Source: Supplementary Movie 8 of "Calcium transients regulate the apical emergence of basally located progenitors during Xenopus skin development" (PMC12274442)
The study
The authors use the developing skin of Xenopus laevis embryos to ask whether calcium inside cells plays a part in apical emergence, the process in which progenitor cells lying beneath the outer skin layer, such as those of multiciliated cells, move up and join that layer.

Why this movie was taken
Phospholipase C (PLC) is an enzyme that can trigger calcium release from internal stores, and this movie compares calcium with and without the PLC inhibitor U73122. Two panels show regions of skin in living embryos during multiciliated cell emergence: control on the left, U73122-treated on the right. Both express GECO-RED, a genetically encoded calcium sensor whose fluorescence rises with calcium. Signal is shown in false colour (pale, blue, black, yellow-orange); no colour key is given, but the scale appears to run in that order from low to high. Confocal imaging; the printed clock runs from 0 to 1800 s over 61 frames, so about 30 s per frame. No scale bar is visible.

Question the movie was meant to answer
How does the calcium signal behave over time in the skin of control and PLC inhibitor-treated embryos, and does it differ between them?

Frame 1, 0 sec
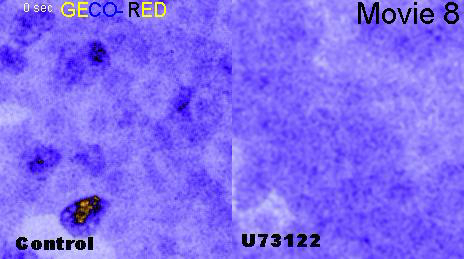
The developing *Xenopus* epidermis has an outer epithelium, mostly goblet cells, and beneath it a layer of progenitors, including those of multiciliated cells. These progenitors squeeze up between outer cells, usually where several meet, and then expand an apical surface using actin-based forces. Calcium could help control that machinery. PLC cleaves the membrane lipid PIP2 to make IP3, which opens IP3 receptors on the endoplasmic reticulum; calcium enters the cytosol, then pumps clear it. Cytosolic calcium bound to GECO-RED raises its fluorescence. If PLC drives this release, U73122 should suppress the transients.

At the start, calcium is uneven across the control skin. One cell has a strongly elevated interior with a lower-signal periphery, and a few others carry weaker, small high spots, while their neighbours stay near baseline. This suggests cells signal individually rather than as a sheet. In the U73122-treated skin no cell stands out from the low, diffuse signal, and drug action has presumably already begun, since no pre-treatment baseline is shown.

One frame cannot separate a calcium transient from a sustained elevation or unequal sensor expression; rise and fall over the coming frames would. Without a lineage marker, the active cells could be emerging multiciliated cells, other intercalating cells or goblet cells.

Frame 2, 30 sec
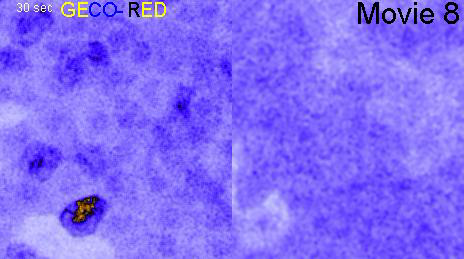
Calcium in the most active control cell stays high for the full 30 s, still concentrated in its interior with a lower periphery and little change in extent. A brief release pulse that pumps cleared within seconds would probably have faded by now, so this cell either has a prolonged elevation, is being re-stimulated between frames, or simply holds more sensor; two frames cannot decide.

The weaker control cells stay recognisable at the same sites. One of two adjoining cells has lost its small peaks and dropped toward its surroundings, which could be the tail of a small release event, ending as calcium is pumped back into the stores or out of the cell. The fall is modest, but the other weak cells hold their levels, so it belongs to that cell rather than to the whole field. Neither its partner nor any other neighbour rises in step with it, so there is no sign of a spreading wave.

The U73122-treated skin remains diffuse and low, with no cell switching on. That fits reduced PLC-driven release, but 30 s is too short to exclude infrequent transients.

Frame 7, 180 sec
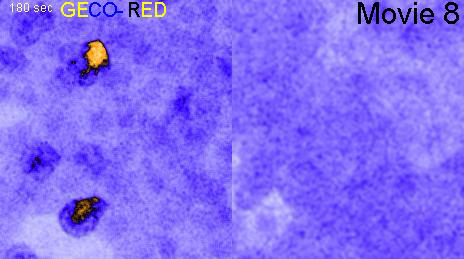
The control cell that lost its small peaks after the first frame, one of two adjoining cells, now fires a large calcium rise, the first clear onset in the movie. It shows no steady build-up through 150 s, then by 180 s most of its visible area exceeds the level of the persistently active cell. Such a threshold-like jump would fit IP3 receptors opening regeneratively, because released calcium helps open more of them, though calcium entry from outside could also contribute. A weaker, patchy fringe reaches toward the adjoining cell and runs along one edge of it; whether it belongs to the firing cell or its neighbour is unclear. More distant cells do not join in.

The persistently active cell remains high throughout, which now argues against a single short pulse and favours sustained calcium or more sensor. The small central peak in another control cell strengthens until about 90 s, then fades, perhaps a weak local release.

The U73122-treated skin shows no comparable rise, consistent with a PLC requirement, but one large control event is too few to establish a difference.

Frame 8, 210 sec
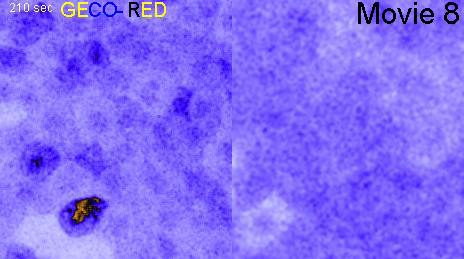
The control cell that fired has already cleared most of its calcium: its signal falls from the highest level in the field to a small central remnant only slightly above its surroundings. Because it was quiet at 150 s, the whole large rise lasted less than about 60 s, so this is a true transient rather than unequal sensor expression. Such a quick end probably reflects IP3 receptors closing, as high calcium inhibits them, while pumps return calcium to the endoplasmic reticulum or export it. At 30 s sampling, the true peak and decay rate are unresolved.

The patchy fringe toward the adjoining cell fades too, leaving only weak signal there, and no further cell fires, so the rise did not spread as a wave. The persistently active cell stays high, showing that control cells differ in how long calcium stays raised.

The U73122-treated skin remains diffuse and without a transient.

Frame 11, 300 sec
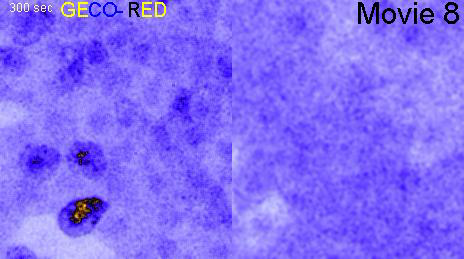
A second control cell now raises its calcium. It belongs to a pair lying beside the persistently active cell, well away from the cell that fired at 180 s. It is only weakly above its surroundings through 270 s, then within one interval its whole rounded outline becomes distinct and a small interior core approaches the level of the persistently active cell. Again there is no steady build-up, as expected if IP3 receptors open once a threshold is crossed. This rise is more confined than the first, either a weaker release or a larger one caught while rising or falling.

Its partner in the pair keeps the small, weak core it has held since the start and does not join in. The first responder, meanwhile, returned to about its earlier level by 240 s. About two minutes and roughly two lengths of the persistently active cell divide the two rises, and nothing visible travels between them, so each cell probably fires on its own, although a delayed signal remains possible.

The persistently active cell stays high. The U73122-treated skin still produces no transient, making the contrast somewhat stronger, though two events remain few.

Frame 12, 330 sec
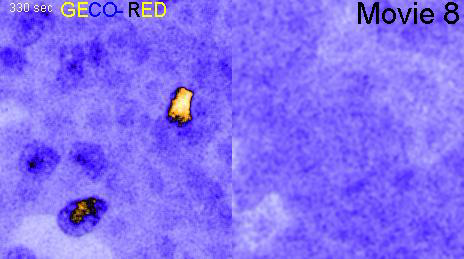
A third control cell, well away from the pair beside the persistently active cell, fires a large calcium rise. It is the cell whose central peak strengthened around 90 s. At 300 s it was only modestly above its surroundings; by 330 s almost its entire visible, angular profile has jumped to the highest level in the field, with a ragged, weaker end. The sharp edge and quiet neighbours indicate that the rise stays within one cell, as expected if calcium release is regenerative inside the cell but little calcium or IP3 passes through junctions. Its compact, angular profile could be a small surface wedged between outer cells, but without a lineage marker that is a guess.

The second cell has meanwhile lost its high core but is still slightly raised, so its rise was also brief, under about 60 s at the higher level, and stayed confined at the times sampled. The persistently active cell is unchanged.

Control cells thus fire asynchronously and with different strengths. The U73122-treated skin still shows no transient, which strengthens the case for PLC-dependent release without proving it.

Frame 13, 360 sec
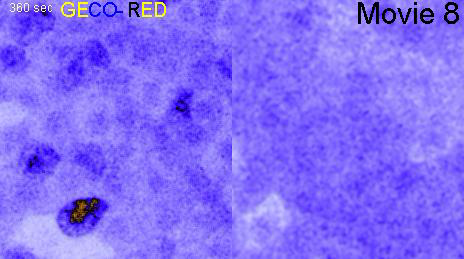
The third control cell has cleared most of its calcium within one 30 s interval. It falls from the field's highest level to weak residual signal across part of its former profile, with a small, slightly higher patch near the middle. Since it was only modestly raised at 300 s, its large rise lasted under about 60 s, like the first cell's. Two large transients with this rapid rise and fall suggest a shared cycle, probably IP3 receptors closing while pumps refill the stores or export calcium. The leftover patch may mark slower clearance there, or simply thicker cytoplasm with more sensor.

Neighbouring cells did not fire as this one recovered, so there is still no sign of a spreading wave. In the pair beside the persistently active cell, one loses its last small peak while the other keeps a weak one. The persistently active cell stays high, so it is not following the same quick on-off cycle.

The U73122-treated skin again shows no transient.

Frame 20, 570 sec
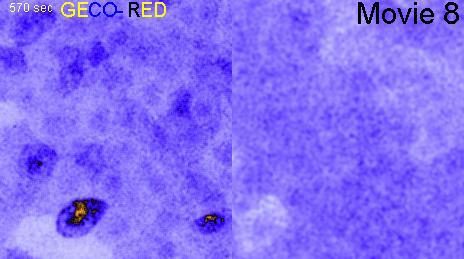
A fourth control cell raises its calcium after more than three minutes in which the frames show no other large rise. It lies apart from the earlier responders and is barely distinguishable from its surroundings through 540 s. By 570 s a small, elongated cell profile stands out, with a core as high as the persistently active cell's and a weaker periphery. Appearing within one 30 s interval from near baseline, this is a real calcium change rather than high sensor expression. It fits threshold-triggered release, caught either while rising or already declining. No neighbour rises with it, so firing still looks cell-autonomous and irregular, perhaps because each cell's IP3 level crosses threshold at its own time.

The third cell keeps only weak, flickering residual signal and has not fired again at full strength, so it shows no sign yet of fast, regular oscillation. The persistently active cell remains high.

The U73122-treated skin stays diffuse and shows no transient, extending the contrast with control.

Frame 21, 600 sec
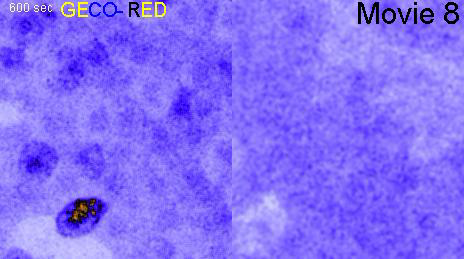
The fourth control cell has already cleared its calcium. Its raised core and weaker periphery both vanish within one 30 s interval, and the cell can no longer be told from its surroundings. Because it was also near baseline at 540 s, the whole rise lasted under about 60 s, matching the earlier brief events. Fast removal by pumps, once release channels close, would explain this. A shift out of focus is less likely, since nearby cells look unchanged.

Unlike the first and third cells, this one keeps no visible remnant. Its release may have been smaller and easier to clear, or it may hold less sensor, so that its resting level blends in. Again no neighbour fires as it recovers.

The persistently active cell stays high, its peak regions only rearranging within the interior, so sustained and brief calcium signals still coexist in control skin. The U73122-treated skin shows no transient through 600 s, a third of the recording.

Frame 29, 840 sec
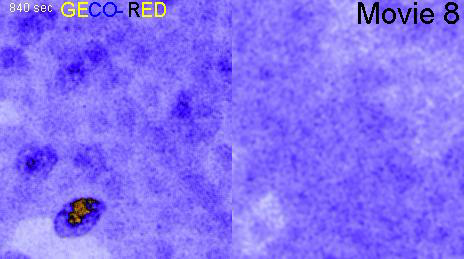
Control skin goes quiet for these four minutes: no cell shows a large calcium rise at the times sampled, and none of the four earlier responders fires again. Release therefore comes in sparse, irregular events, perhaps because IP3 seldom reaches threshold in any one cell. The small core in the second responder's partner, a cell that has not itself fired, only flickers around its usual level. The cell adjoining the first responder begins to strengthen slightly in its core, though so far barely beyond its usual variation.

The persistently active cell has now kept a high interior for 14 minutes, with its high region holding nearly the same place. Sustained entry or release, failing calcium removal in a stressed cell, or simply more sensor could explain this; its calcium does not follow the brief on-off cycle.

The U73122-treated skin also stays without a transient, but this interval adds little to the comparison, since control was silent too. Individual cells are also hard to make out there, so weaker sensor expression or a different focal plane could hide small events.

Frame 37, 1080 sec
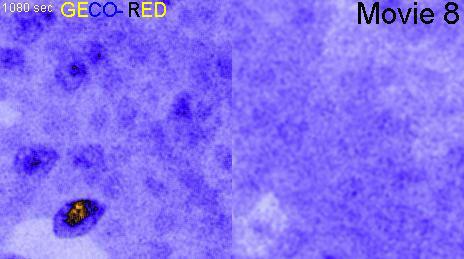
Control skin stays without a large calcium rise for another four minutes at the times sampled, so eight minutes have now passed since the fourth brief event ended. All four rises fell within the first ten minutes. Release may simply be sparse and irregular, but it could also be slowing as stores run down, IP3 production falls or imaging stresses the skin; a single field cannot tell these apart.

One cell changes in a different way. The cell adjoining the first responder has a small core that flickers from frame to frame but, averaged over minutes, grows stronger and larger, while the background stays level. This slow, lasting gain could be a creeping rise in calcium or repeated weak local release, but a cell moving into focus or drawing its contents together would look the same. The first responder beside it shows only a tiny spot at 1050 to 1080 s, barely above noise.

The persistently active cell keeps its high interior and lower periphery, now for 18 minutes. The U73122-treated skin remains without a transient, but with control also silent, this interval again adds little evidence that PLC is required.

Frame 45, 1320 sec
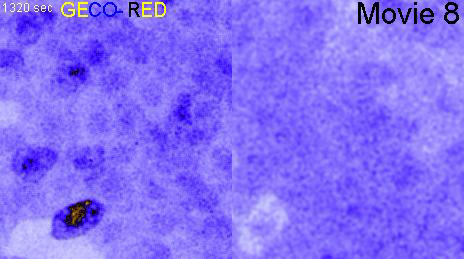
Control skin stays quiet for another four minutes. No cell shows a large calcium rise at the times sampled, so twelve minutes have passed without a clear event, longer than the ten-minute stretch that held all four. This leans towards a real decline in release, perhaps from falling IP3 production or less excitable stores, but four events in one field are too few to exclude a chance gap.

The cell adjoining the first responder keeps its strengthened core and gains a little more, while the first responder's own tiny spot has faded. The core has now been above its early level for several minutes without becoming a cell-wide rise, so it does not follow the brief on-off cycle. If it is calcium, it is a slow, local elevation below the firing threshold; a change in focus or cell shape remains possible.

The persistently active cell keeps its high interior at 22 minutes. The U73122-treated skin shows no transient. With control equally silent, the evidence that PLC is required still rests on the first ten minutes.

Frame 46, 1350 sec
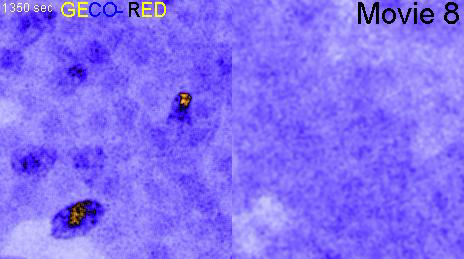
The third responder fires a strong calcium rise again, 17 minutes after its first, ending more than twelve minutes without a clear event. My earlier lean towards a lasting decline is therefore weakened: this cell still has releasable calcium and working channels, so sparse, irregular firing explains the gap more simply. It was only modestly above its surroundings at 1320 s; 30 s later a compact area at one end, about a quarter of the area that rose at 330 s, exceeds the level of the persistently active cell, while the rest of its elongated profile rises little.

This lopsided pattern could be release beginning where IP3 receptors are clustered, a short intracellular wave caught early or late, or a taller part of the cell crossing the focal plane. The same cell filled almost completely at 330 s, so the low part is able to respond.

No neighbour joins in, and the persistently active cell stays high. The U73122-treated skin remains without a transient, so this control event adds modest new support for PLC dependence.

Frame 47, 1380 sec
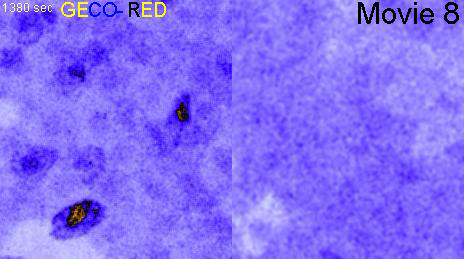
Calcium in the newly active control cell stays high but changes place. The end that peaked at 1350 s has fallen to only modestly raised signal, while a smaller, weaker core now sits nearer the middle of the same elongated profile. Because the profile largely holds its position, the peak has probably moved within the cell. Calcium could be cleared at the first site while IP3 receptors further along open, either as a slow internal spread or as a second local release. Calcium waves in other cells usually cross a cell within seconds, so 30 s sampling cannot show a continuous front. A fixed, taller region now explains the lopsided signal less well, though a change in cell shape or focus remains possible.

This rise spans two consecutive frames, whereas the earlier brief events had lost their high signal by the next, so clearance is slower here or release is renewed. Neighbours still do not join. The persistently active cell remains high, and the U73122-treated skin again shows no transient.

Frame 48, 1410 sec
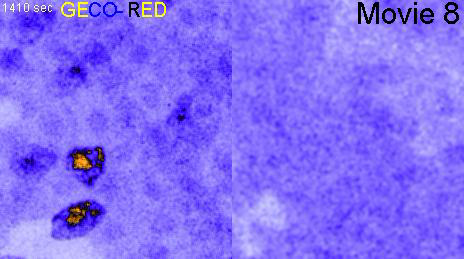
The second responder, in the pair beside the persistently active cell, now fires strongly. It was only weakly raised at 1380 s; by 1410 s its angular outline is sharp, with calcium highest in a compact region and along the opposite edge, and lower between them. Release sites or pumps may be unevenly distributed, or an organelle such as the nucleus could shape the pattern. This cell first rose at 300 s, so it has fired again after 18.5 minutes, and over a larger area. Its stores evidently hold enough calcium for another release, which argues against permanent exhaustion. Its partner in the pair stays at its usual weak level and has not fired at any time sampled.

The elongated cell has meanwhile dropped to a small, weak remnant, so its high calcium lasted more than 30 s but less than about 90 s. The two cells fired about a minute apart, but those between them stayed quiet, so a relayed wave is unlikely.

The persistently active cell remains high. The U73122-treated skin again shows no transient, adding modestly to the case for PLC-dependent release.

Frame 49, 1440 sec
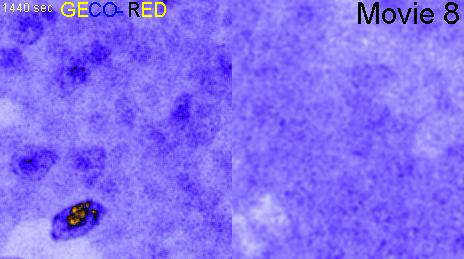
The refiring cell of the pair has already cleared its calcium, dropping within one 30 s interval from a strong rise to the weakly raised level it held before. Since it was also low at 1380 s, this rise lasted under about 60 s, like most of the earlier ones. Fast removal by pumps, once release channels close, would explain it, and this late in the recording the cell evidently still clears calcium well.

The faint signal left behind repeats the pattern seen at the peak: strongest in the same compact region, weaker along the opposite edge and at the tapered end. A pattern that survives clearance probably reflects fixed cell structure, such as the nucleus, thicker cytoplasm or uneven sensor, so uneven release sites now look less likely as its cause.

The elongated cell loses the last of its small remnant, and no neighbour fires. The persistently active cell stays high with its peaks rearranged, and the U73122-treated skin again shows no transient.

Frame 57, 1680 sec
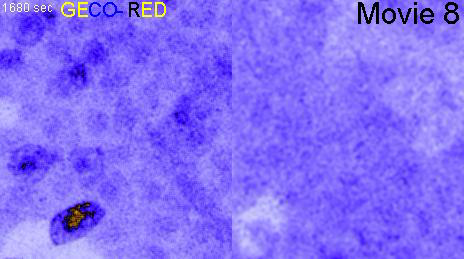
Control skin falls quiet again: after the two rises about a minute apart near 1350 to 1410 s, no cell shows another large calcium rise at the times sampled through 1680 s. Firing thus looks sparse and irregular, with silent stretches of minutes, as expected if each cell only occasionally makes enough IP3 to cross its release threshold.

Both cells of the pair beside the persistently active cell keep weak, unevenly distributed signal, with the small core of the partner that has not fired flickering at nearly the same site. This steadiness over four minutes supports fixed structure, such as a nucleus or thicker cytoplasm, over ongoing local release. The cell adjoining the first responder holds its strengthened core but gains little more.

The persistently active cell holds its high interior at 28 minutes, with a closely similar pattern from frame to frame, so high sensor content remains as plausible as sustained calcium. Its body, however, has grown longer and a pointed corner now stands out beside the signal-poor cell, while its visible area stays about the same. The cell or its neighbours are reshaping it without a matching change in calcium.

The U73122-treated skin shows no transient, but with control silent this adds little evidence for PLC dependence.

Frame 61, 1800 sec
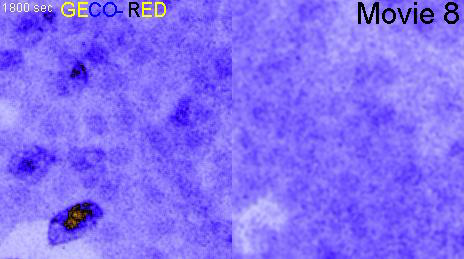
Control skin ends the recording without another event: no cell fires a large calcium rise in these last two minutes. The pair's weak cores only flicker, while the cell adjoining the first responder keeps a core stronger than it began with. The persistently active cell keeps its high interior for the full 30 minutes, so it never joins the brief on-off cycle.

Over the whole movie, four control cells produced six clear rises, two of the cells firing twice. Most were over within about 60 s, and none visibly spread through the field, fitting occasional, cell-autonomous release followed by fast clearance. The U73122-treated skin produced none, apart from a faint patch at the field's edge near 1740 s no stronger than a resting control cell. This is consistent with PLC making the IP3 that opens the stores.

The contrast rests on one small field per condition. The treated panel looks smoother and its cell outlines are poorly resolved, so focus, processing or sensor level could hide small events, but a rise as strong as the control ones would have stood out. In other cells U73122 has blocked calcium entry or released stored calcium independently of PLC (PMC1888687), so lost transients would not prove PLC dependence. No cell is seen emerging, so a link to apical emergence remains untested here.

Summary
In developing *Xenopus* skin, PLC can make IP3, which opens calcium channels on the endoplasmic reticulum; pumps then restore resting calcium. GECO-RED shows four control cells producing six clear, irregular calcium rises at 180, 300, 330, 570, 1350 and 1410 s. Most lost their high signal within about 60 s. The elongated cell's second rise, at 1350 s, lasted longer, its peak apparently moving within the cell by 1380 s. Neighbours did not fire in sequence, so any signal passing between cells was too weak, or too brief for 30 s sampling, to detect. Long silences, including about 600 to 1320 s, separated events, perhaps because cells only occasionally reach the release threshold. One cell stayed high for all 1800 s, through sustained calcium or high sensor content. Another, adjoining the first responder, slowly strengthened its core after about 700 s and never fired a cell-wide rise. The U73122-treated skin stayed low and diffuse, without a visible transient. The movie does not show calcium stores, IP3 or a completed cell emergence.

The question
The movie answers partly. Control skin shows sparse, brief, mostly cell-confined calcium rises beside one persistently high cell; U73122-treated skin shows neither. Onset and clearance at 180 to 210 s, 330 to 360 s, 570 to 600 s and 1410 to 1440 s show this best, with 1350 to 1380 s showing the longer event. Another study also saw irregular bursts in this skin, mostly in multiciliated cells and occasionally in other intercalating cells (PMC11942550), which makes those cells likely candidates here, though none is marked. The difference fits PLC-dependent release but does not prove it. There is one small field per condition and no pre-treatment baseline. The treated panel is smoother, with cells poorly resolved, so small events could be missed, though rises as strong as the control ones would have stood out. U73122 can also alter calcium entry and stores without acting through PLC (PMC1888687).

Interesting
First, two cells fire twice: the elongated cell at 330 and 1350 s, and one of the pair beside the persistently high cell at 300 and 1410 s. Position makes both identities clear. The other cell of that pair never fires. Repeat firing could mark a cell type or stage primed for release; longer, faster imaging with lineage markers would test it.

Second, the persistently high cell changes from a rounded oval at 0 s to a longer, angular profile with a pointed corner by 1800 s, while its visible area stays about the same. It could be migrating, changing shape beneath the surface or being pulled by neighbours. The change is clear, its cause is not. Membrane, actin and multiciliated-cell markers with depth imaging would test whether it is emerging.

Third, the slow strengthening beside the first responder differs in pace from every brief rise. It could be creeping calcium, or a cell coming into focus. The gain is clear, its meaning uncertain; a calcium-insensitive reference protein would separate these, and would also show whether the persistently high cell simply holds more sensor.

